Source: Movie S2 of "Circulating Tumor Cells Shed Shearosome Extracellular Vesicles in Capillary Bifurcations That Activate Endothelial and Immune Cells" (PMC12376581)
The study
The authors build microfluidic models of human capillary bifurcations, drive circulating tumour cells, cancer cell lines and other cells through them at physiological pressures, and film how the cells behave there.

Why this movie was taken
It is part of the basic description of single cells passing through a constricted bifurcation. The cells are MDA-MB 231 human breast cancer cells; no drug treatment is stated for this movie. Cytoplasm is stained with CMFDA cell tracker (green) and nuclei with Hoechst-33342 (blue). The device is bifurcation variant UNA (unequal daughter channels, narrow angle between them, asymmetric layout). Constricted devices are 7 µm high, and flow is driven by a hydrostatic pressure of about 10-30 cm of water. It is a single fluorescence view; the channel walls are hardly visible. No clock or scale bar is seen in the first and last frames, and the frame interval and flow direction are not stated.

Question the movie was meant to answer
What happens to the shape, cytoplasm and nucleus of a tumour cell as it meets and passes through a capillary-sized bifurcation?

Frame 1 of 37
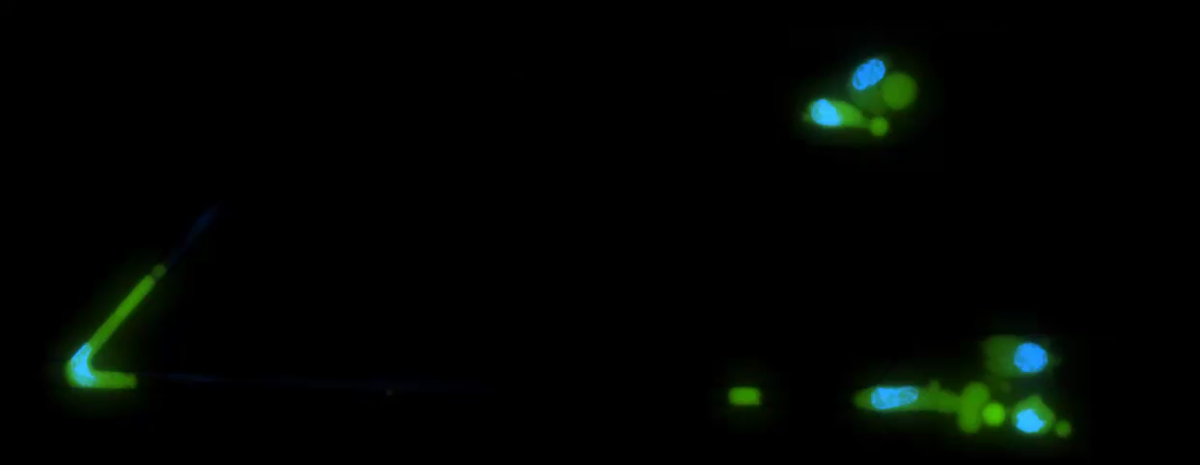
A single MDA-MB-231 cell is straddling the fork of the model capillary, with its body pushed into both daughter channels at once. CMFDA fills its cytoplasm and shows a longer, thinner arm in the oblique branch and a short, thicker arm in the other; Hoechst shows the nucleus folded at the junction, reaching into the root of the oblique arm. Flow probably enters at the fork's closed end, so the two arms are being driven downstream against the dividing wall.

Such a cell is held by a pressure drop across its body and resisted by its actin cortex, by wall friction and above all by its nucleus, usually the largest and stiffest organelle. Cytoplasm can flow into both branches, but an intact nucleus must commit to one, so the movie tests which arm wins, or whether the cell divides its contents or tears. The faint round body at the oblique arm's tip is probably a bleb, where membrane has lifted off the cortex.

Cells farther along, probably past the constrictions, carry rounded nuclei and several bleb-like spheres. A plug of cytoplasm without visible nucleus sits behind them, probably a fragment shed by an earlier cell. Faint Hoechst streaks ahead of both arms may be DNA left by earlier cells, though one frame cannot show this.

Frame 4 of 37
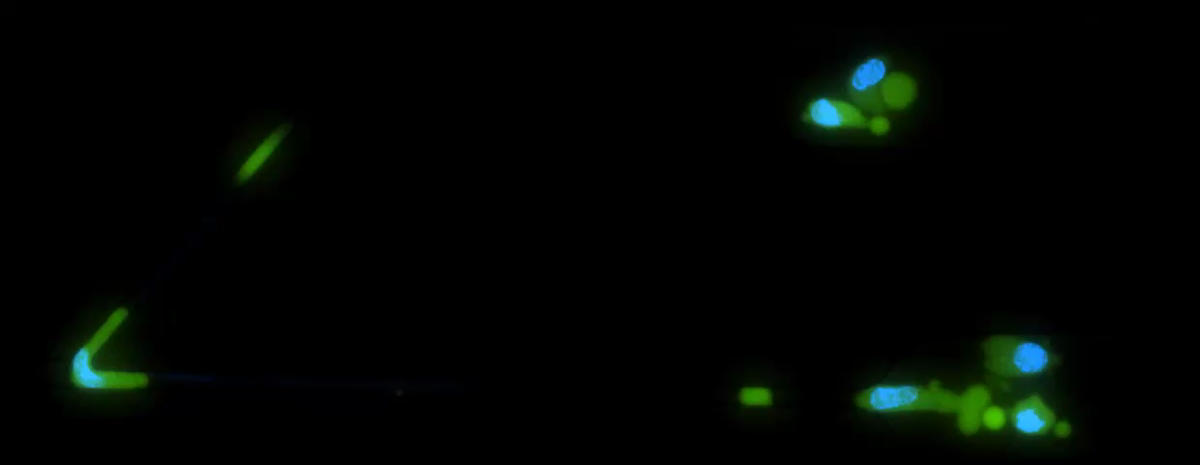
The cell has torn in two through its cytoplasm while its nucleus stayed whole at the fork. The oblique arm lengthened slowly and developed a narrow waist partway along; by the next frame it had parted there, leaving a rounded stub. Pressure was probably pulling the arm away from a nucleus held at the junction until the thinned cortex failed and membrane tension pinched the neck closed. The cell's CMFDA signal drops by about a fifth and the freed piece carries a similar amount, so the membranes seem to have sealed rather than spilled.

The freed piece shows no Hoechst, so it is an anucleate fragment. It shot down the branch, far faster than the attached arm had advanced, so fluid is probably leaking past the cell behind it. This strengthens the idea that the plug in the other branch was also shed.

The nucleus is not completely stuck: it crept slightly out of the oblique arm's root while the other arm advanced. The plug ahead lurched away from the fork in the first step and then stopped, so flow in that branch runs outward but unevenly. The oblique Hoechst streak drifted and faded, suggesting loose material or dye in the fluid.

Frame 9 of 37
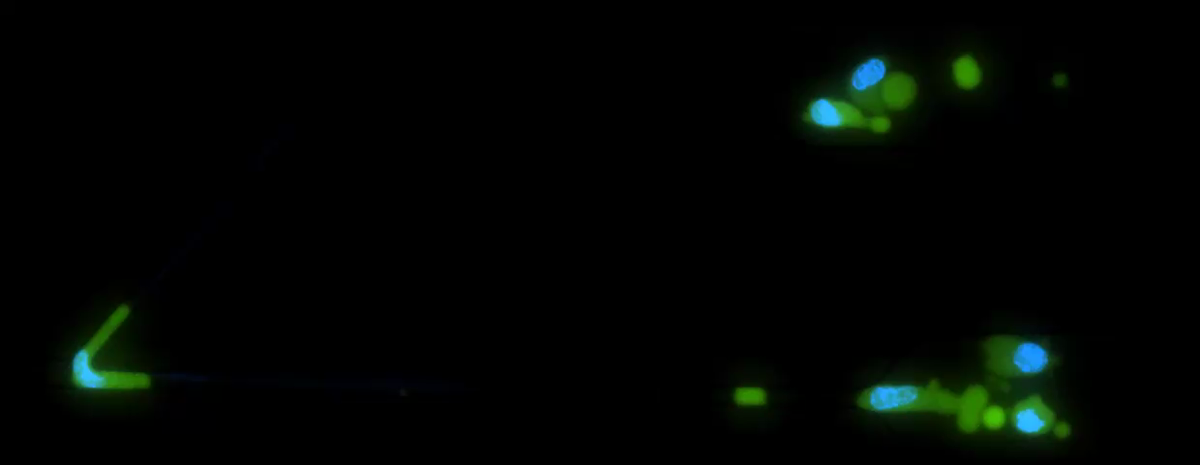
The torn-off piece has left the narrow branch and rounded into a compact CMFDA-bright sphere without visible Hoechst. Rounding without dye loss shows that its membrane resealed, and once the walls stopped squeezing it, surface tension, perhaps with remaining cortex, drew it together. A smaller sphere leads it, probably the bleb seen earlier at the arm's tip, so one arm seems to have yielded two anucleate fragments. They raced through the narrow channel, then slowed where it probably widens. Their continued drift past stationary nucleated cells supports fluid leaking past the lodged cell.

The parent has almost stalled: its nucleus has stopped creeping and remains folded at the junction, and both arms extend only marginally. Shedding cytoplasm did not free it, consistent with the nucleus as the main obstacle, though wall friction may contribute.

The stall may also reflect lost drive. In the other branch the leading arm's advance fell to about a fifth of its rate before the tear, and the plug slipped slightly back toward the fork before stopping. Both fit pressures rebalancing when the oblique branch partly opened, although no pressure is measured here.

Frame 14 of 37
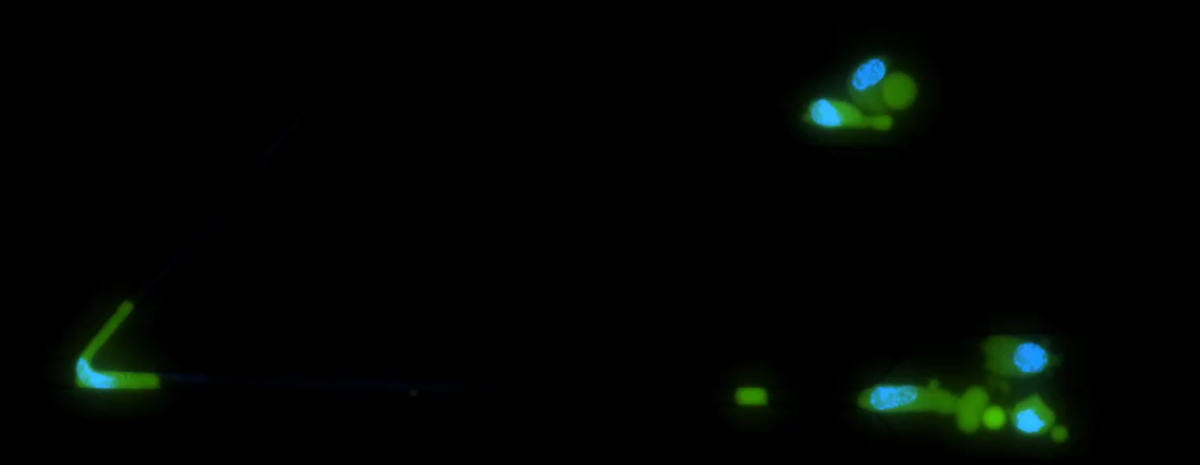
The cell's nucleus is starting to commit to the non-oblique branch. Hoechst shows it drawing out of the oblique arm's root and stretching into the other arm while remaining one continuous, bent body. That arm's advance quickens late in the interval, as expected if the nucleus is slowly yielding to pressure. Lamins and chromatin probably set that yielding rate, although the frames cannot separate nuclear resistance from wall friction. A particle ahead of this arm moves about as far as its tip, suggesting that the cell pushes fluid like a leaky piston.

The oblique arm also lengthens slightly and looks thinner, so it has not begun to retract. The cell is being stretched between both branches, and a second tear remains possible.

Both shed bodies leave the field. The larger stays rounded and CMFDA-filled, so its seal is holding. Both sped up in the same stretch, pointing to locally faster flow rather than to any change in the fragments.

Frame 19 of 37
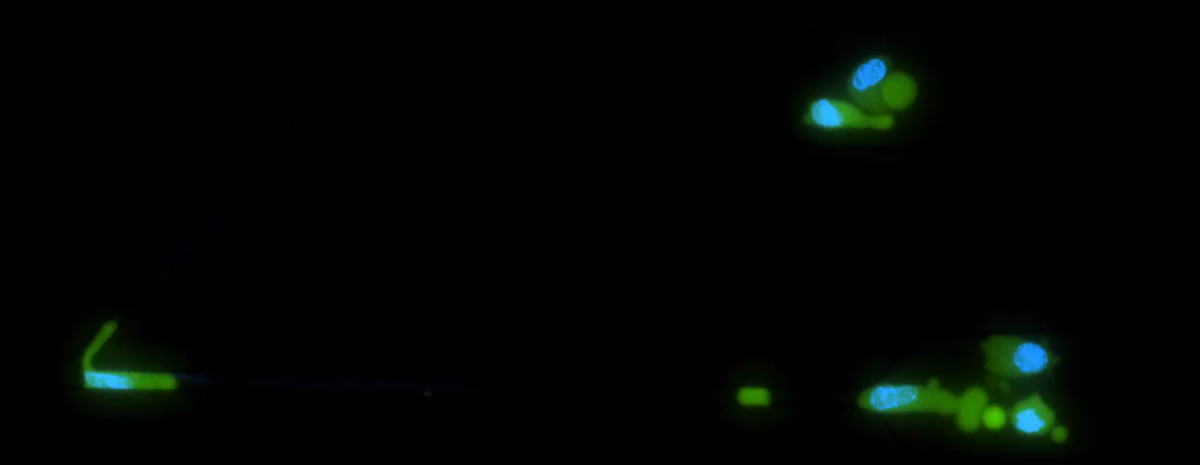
The nucleus has now committed to the non-oblique branch. It slid out of the oblique arm's root and straightened from a folded body into a single elongated one, its rear edge at the fork. The arm ahead of it advanced fairly steadily throughout, as expected of gradual nuclear yielding rather than sudden release. This branch is clearly wider than the oblique one, so the nucleus probably took the path needing less deformation; in related devices most single MDA-MB-231 cells left unequal forks by the larger branch (PMC13197843).

The cell also sheds a second piece. The oblique arm, left with cytoplasm only, thinned and then lost just over a quarter of its length and CMFDA in one step. The leading arm neither surged nor gained that signal, and the whole cell's CMFDA fell by about 6%. In the same frame a CMFDA smear curves past the upper downstream cells, along the first fragment's route, with about as much signal as the cell lost. A fragment racing by explains both better than retraction, though the break itself was not captured and the blur cannot show whether it sealed. The rest of the cell keeps its CMFDA, arguing against gross rupture. The stub remains attached behind the nucleus and must now be dragged out or shed.

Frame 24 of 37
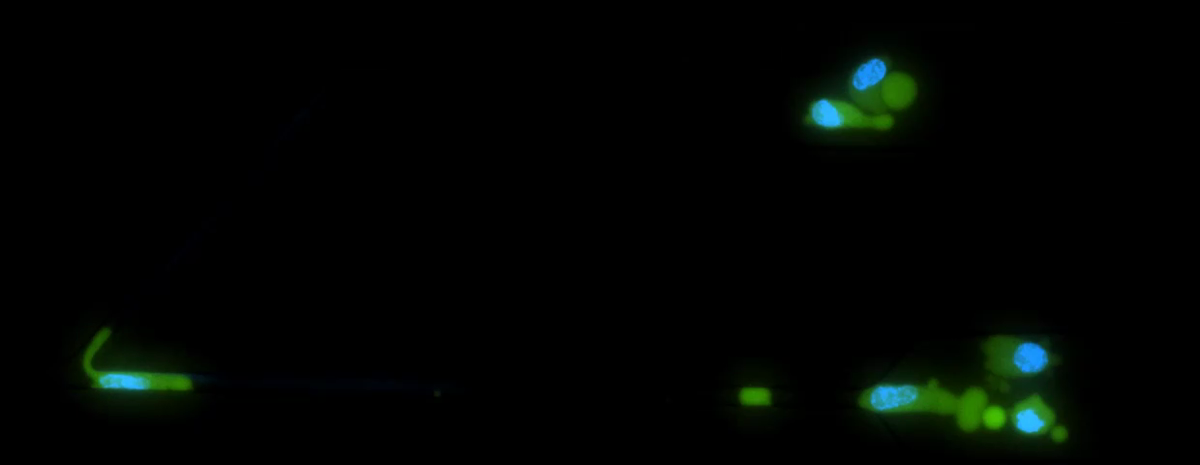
The whole cell is now sliding into the non-oblique branch. The nucleus has left the fork, and its front and rear move about as far as the leading tip, so it travels with the cytoplasm instead of stretching further. Its Hoechst outline stays elongated and continuous. The advance starts almost imperceptibly and then quickens, probably because the nucleus no longer has to bend around the junction.

The oblique stub has begun to reverse. Its tip withdraws toward the fork by less than the body advances, while the stub thins slightly and its base curves around the dividing wall into a narrow link behind the nucleus. The moving body is probably reeling it in through cortical and membrane tension, against wall drag and fluid still pushing down that branch. This gradual withdrawal makes a tear the better explanation for the earlier abrupt shortening.

The anucleate plug ahead barely shifts, so fluid displaced by the cell probably leaks past it.

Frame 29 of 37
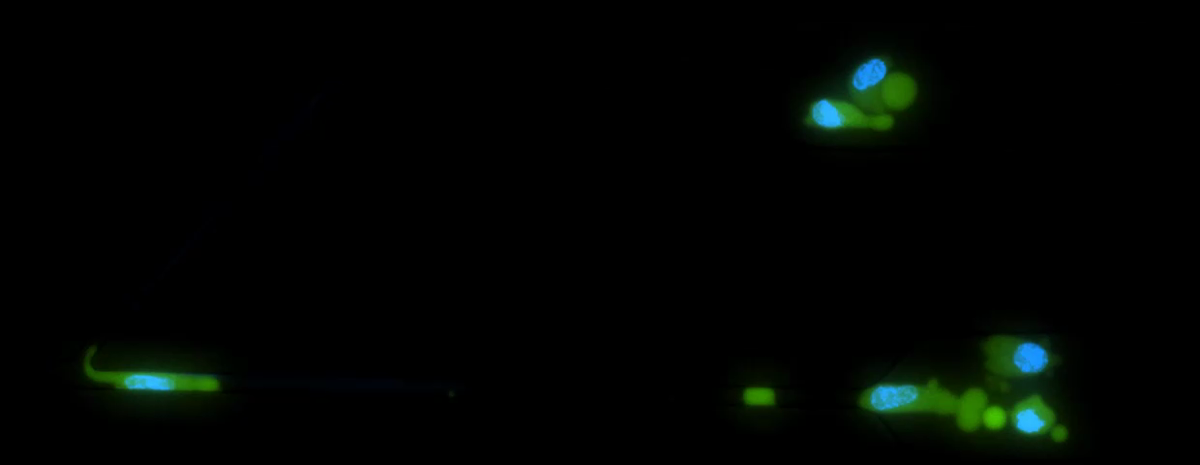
The cell is now reeling its trailing arm out of the oblique branch, and body and tail move almost as one. The body keeps a fairly steady pace into the non-oblique branch, while the stub's tip withdraws nearly as far, more than before. The CMFDA-filled tail slides around the dividing wall like a rope over a corner, lengthening behind the nucleus as the stub shortens and thins. Because the link stays continuous, its membrane and cortex are so far bearing the load. The low tension implied by this near-matched motion probably makes another tear less likely than when the nucleus was lodged.

The nucleus keeps about the same elongated length and travels with the leading tip. It is still confined, but no longer visibly deforming, and no Hoechst fragment trails into the tail.

The particle ahead moves about half as far as the tip, and the anucleate plug creeps only slightly, so the gap closes. Displaced fluid is probably leaking around both the cell and the plug.

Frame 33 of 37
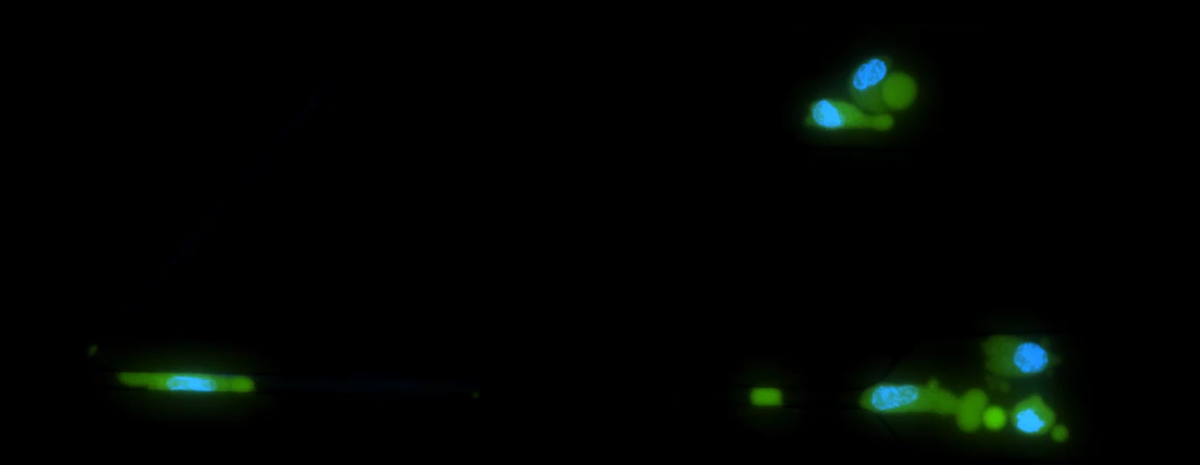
The cell has pulled almost all of itself out of the oblique branch, drawing the last of its tail out into a thread. The tail's bend at the dividing wall thinned abruptly to a faint strand while the body was still moving slowly, then faded from view. Membrane tension and wall drag probably squeezed cytoplasm out of this neck into both ends, leaving the tail's tip as a dim CMFDA bead near the fork.

The bead slips very slightly away from the fork as the neck thins, then back toward it as the body makes its largest advance. A membrane tether too thin to see could still be pulling it, or local fluid may be shifting it, so neither separation nor attachment is proven. It holds less than 1% of the cell's CMFDA and no visible Hoechst, so little is at stake beside the cytoplasm already shed.

The body keeps its length and accelerates, as expected once tail drag falls. The nucleus, intact and elongated, advances slightly farther than either cell end, sliding forward through the cytoplasm. The particle and plug ahead also move more late on, suggesting stronger fluid displacement or flow.

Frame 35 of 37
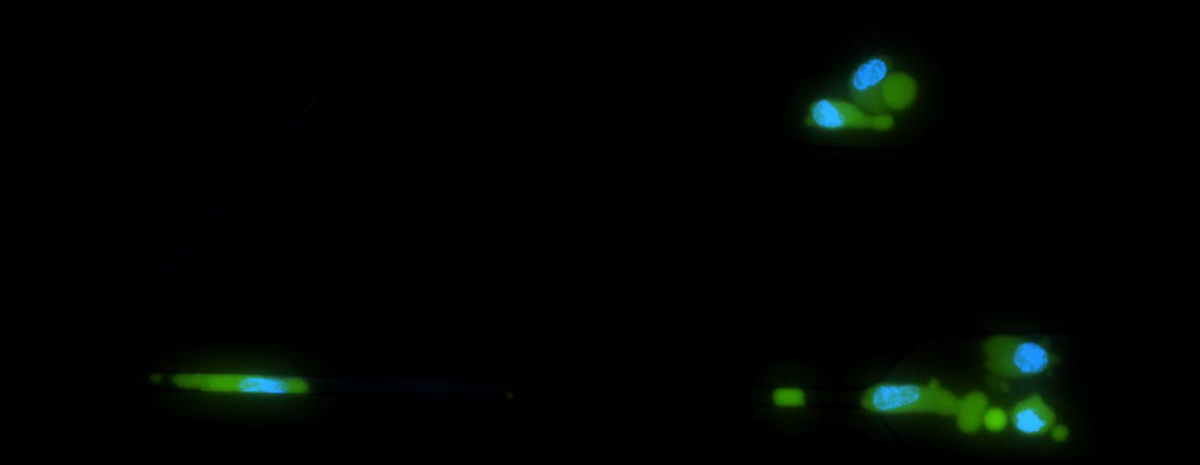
The small CMFDA remnant has followed its cell: it came back out of the oblique branch, rounded the dividing wall and entered the non-oblique branch, then moved faster than the body and narrowed the gap. A membrane tether too thin to see is probably pulling it in, since a loose fragment should have been carried down the oblique branch; fluid drawn in behind the cell remains possible.

The body speeds up at constant length, consistent with little remaining tail drag. Its nucleus moves faster than either cell end, closing on the leading tip while CMFDA-bright cytoplasm gathers behind it. The nucleus probably plugs most of the channel, so pressure pushes it forward as cytoplasm squeezes back around it. It stays whole and elongated. The particle and anucleate plug ahead also speed up but move less than the tip, supporting leaky-piston motion.

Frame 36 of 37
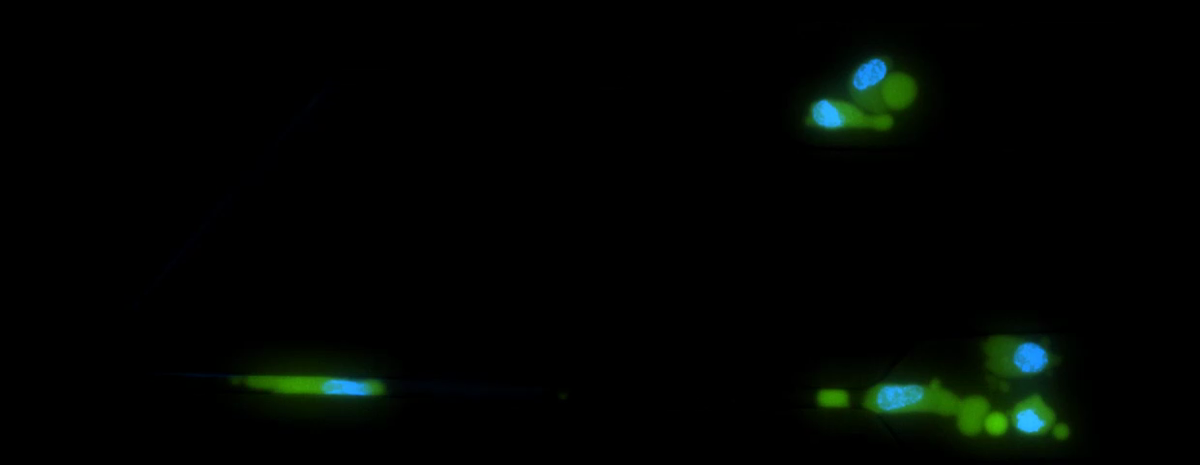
The cell is now running freely down the non-oblique branch, covering just over half its own length in a single frame while its length barely changes. With the fork and most tail drag behind it, pressure now mainly works against wall friction and fluid ahead. The nucleus still outpaces both cell ends slightly, nearing the leading tip as cytoplasm stays pooled behind, which supports it being the main plug that pressure pushes on. It remains whole and elongated.

The small CMFDA remnant almost touches the cell's rear, having moved slightly faster than it. That fits a shortening membrane tether, although fluid drawn along behind the cell could do the same.

A thin Hoechst streak now lies along the wall just vacated. It overlaps the streak that lay ahead of this arm from the first frame and has similar brightness, so the cell probably slid over old residue and dragged it slightly downstream; it is not evidence of nuclear leakage.

The particle and anucleate plug also surge, but less than the tip. The plug nears the downstream nucleated cell, which shifts slightly forward, probably nudged by displaced fluid.

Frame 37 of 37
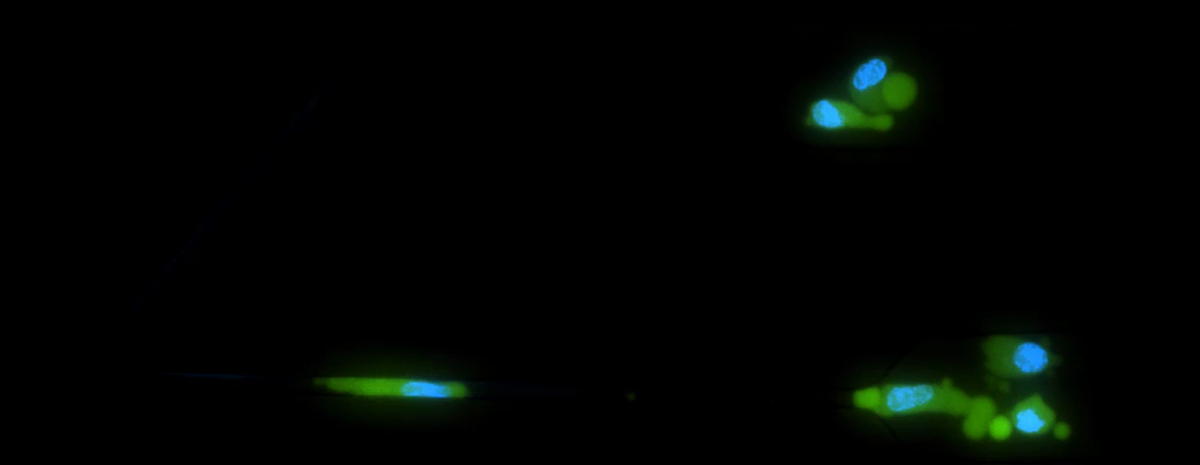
The cell now slides down the non-oblique branch as one unit, covering just over half its length again, so its acceleration has probably levelled off as pressure balances wall friction and fluid resistance. Its nucleus no longer outpaces the cell ends: nucleus and cytoplasm move together, suggesting that their internal rearrangement has settled.

The small CMFDA remnant now looks continuous with the cell's rear. That favours a retained tail over a loose fragment, although close contact could look the same.

Downstream, the anucleate plug reaches the nucleated cell, looks shorter and broader against it, and that cell and nearby spheres shift forward. Fluid displaced by the cell probably drives this. The Hoechst streak stays at the wall, fitting older residue.

Over the movie, the cell lost cytoplasm from one arm but carried an intact-looking, elongated nucleus through the fork. Whether it has hidden nuclear damage, or survives, is not shown.

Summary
A tumour cell driven into a capillary fork is a deformable body under pressure, resisted by its cortex, wall friction and nucleus. At frame 1 this MDA-MB-231 cell straddled the fork, its nucleus folded at the junction. By frame 4 the longer, oblique arm had torn at a thinned waist, releasing an anucleate piece with about a fifth of the cell's CMFDA; it later rounded and left the field by frame 13. The nucleus, which had been creeping, stalled until about frame 11, then slid out of the oblique arm and straightened in the other branch by frame 19. At frame 17 the oblique arm abruptly lost a further piece, about 6% of the remaining CMFDA, as a smear of matching signal passed downstream. From frames 19 to 24 the nucleus left the fork, and from 24 to 33 the cell pulled its remaining arm around the dividing wall. A tiny remnant trailed behind a neck too thin to see and looked rejoined at frame 37. Once free, the cell accelerated sharply (frames 33 to 36), pushing fluid and probably the material ahead. Real durations are unknown.

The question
The movie answers this partly. It shows shape and cytoplasm clearly: the cell extends into both branches (frame 1), loses cytoplasm from one arm twice (frames 4 and 17), then withdraws the rest and continues as one elongated body (frames 24 to 37). The nucleus folds at the fork, commits to one branch (frames 11 to 19) and travels on elongated and undivided; it has not rounded up by the last frame. That the nucleus sets the delay is plausible, but wall friction was not separated from it, and the stall began at the first tear, when driving pressure may also have fallen. Entry into the fork is not shown, nor are envelope rupture, DNA damage or survival. This is one cell in one geometry.

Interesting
1. The cell sheds cytoplasm, and at least the first large piece seals into an anucleate fragment. The fork may therefore trim tumour cells and release large vesicles into the circulation. I am confident of both losses, which together remove about a quarter of the CMFDA signal; whether the second piece sealed is not shown, and the plug's origin is a guess. Test with a membrane dye, propidium iodide and calcium imaging during the tear, then collect the fragments.

2. The nucleus moves from the cell's rear (frame 24) to near its front (frame 35), in two steps. Until frame 29 its distance from the leading tip is unchanged, and the cell merely reels tail in behind it. Only then does it close on the tip, leaving about a third of that distance by frame 36. Pressure may push it as a plug while cytoplasm leaks back around it. The shift is clear, the mechanism moderately likely. Test by lamin A/C knockdown, or by tracking cytoplasmic beads at several pressures.

3. The small remnant leaves the oblique branch and follows the cell (frames 33 to 37), although its link was invisible. A membrane tether may let cells recover cytoplasm rather than shed it. I am only moderately sure, since fluid could carry it and it holds under 1% of the CMFDA. Test with a membrane marker at faster frame rates, with tracer beads beside it, or by cutting the link with a laser.

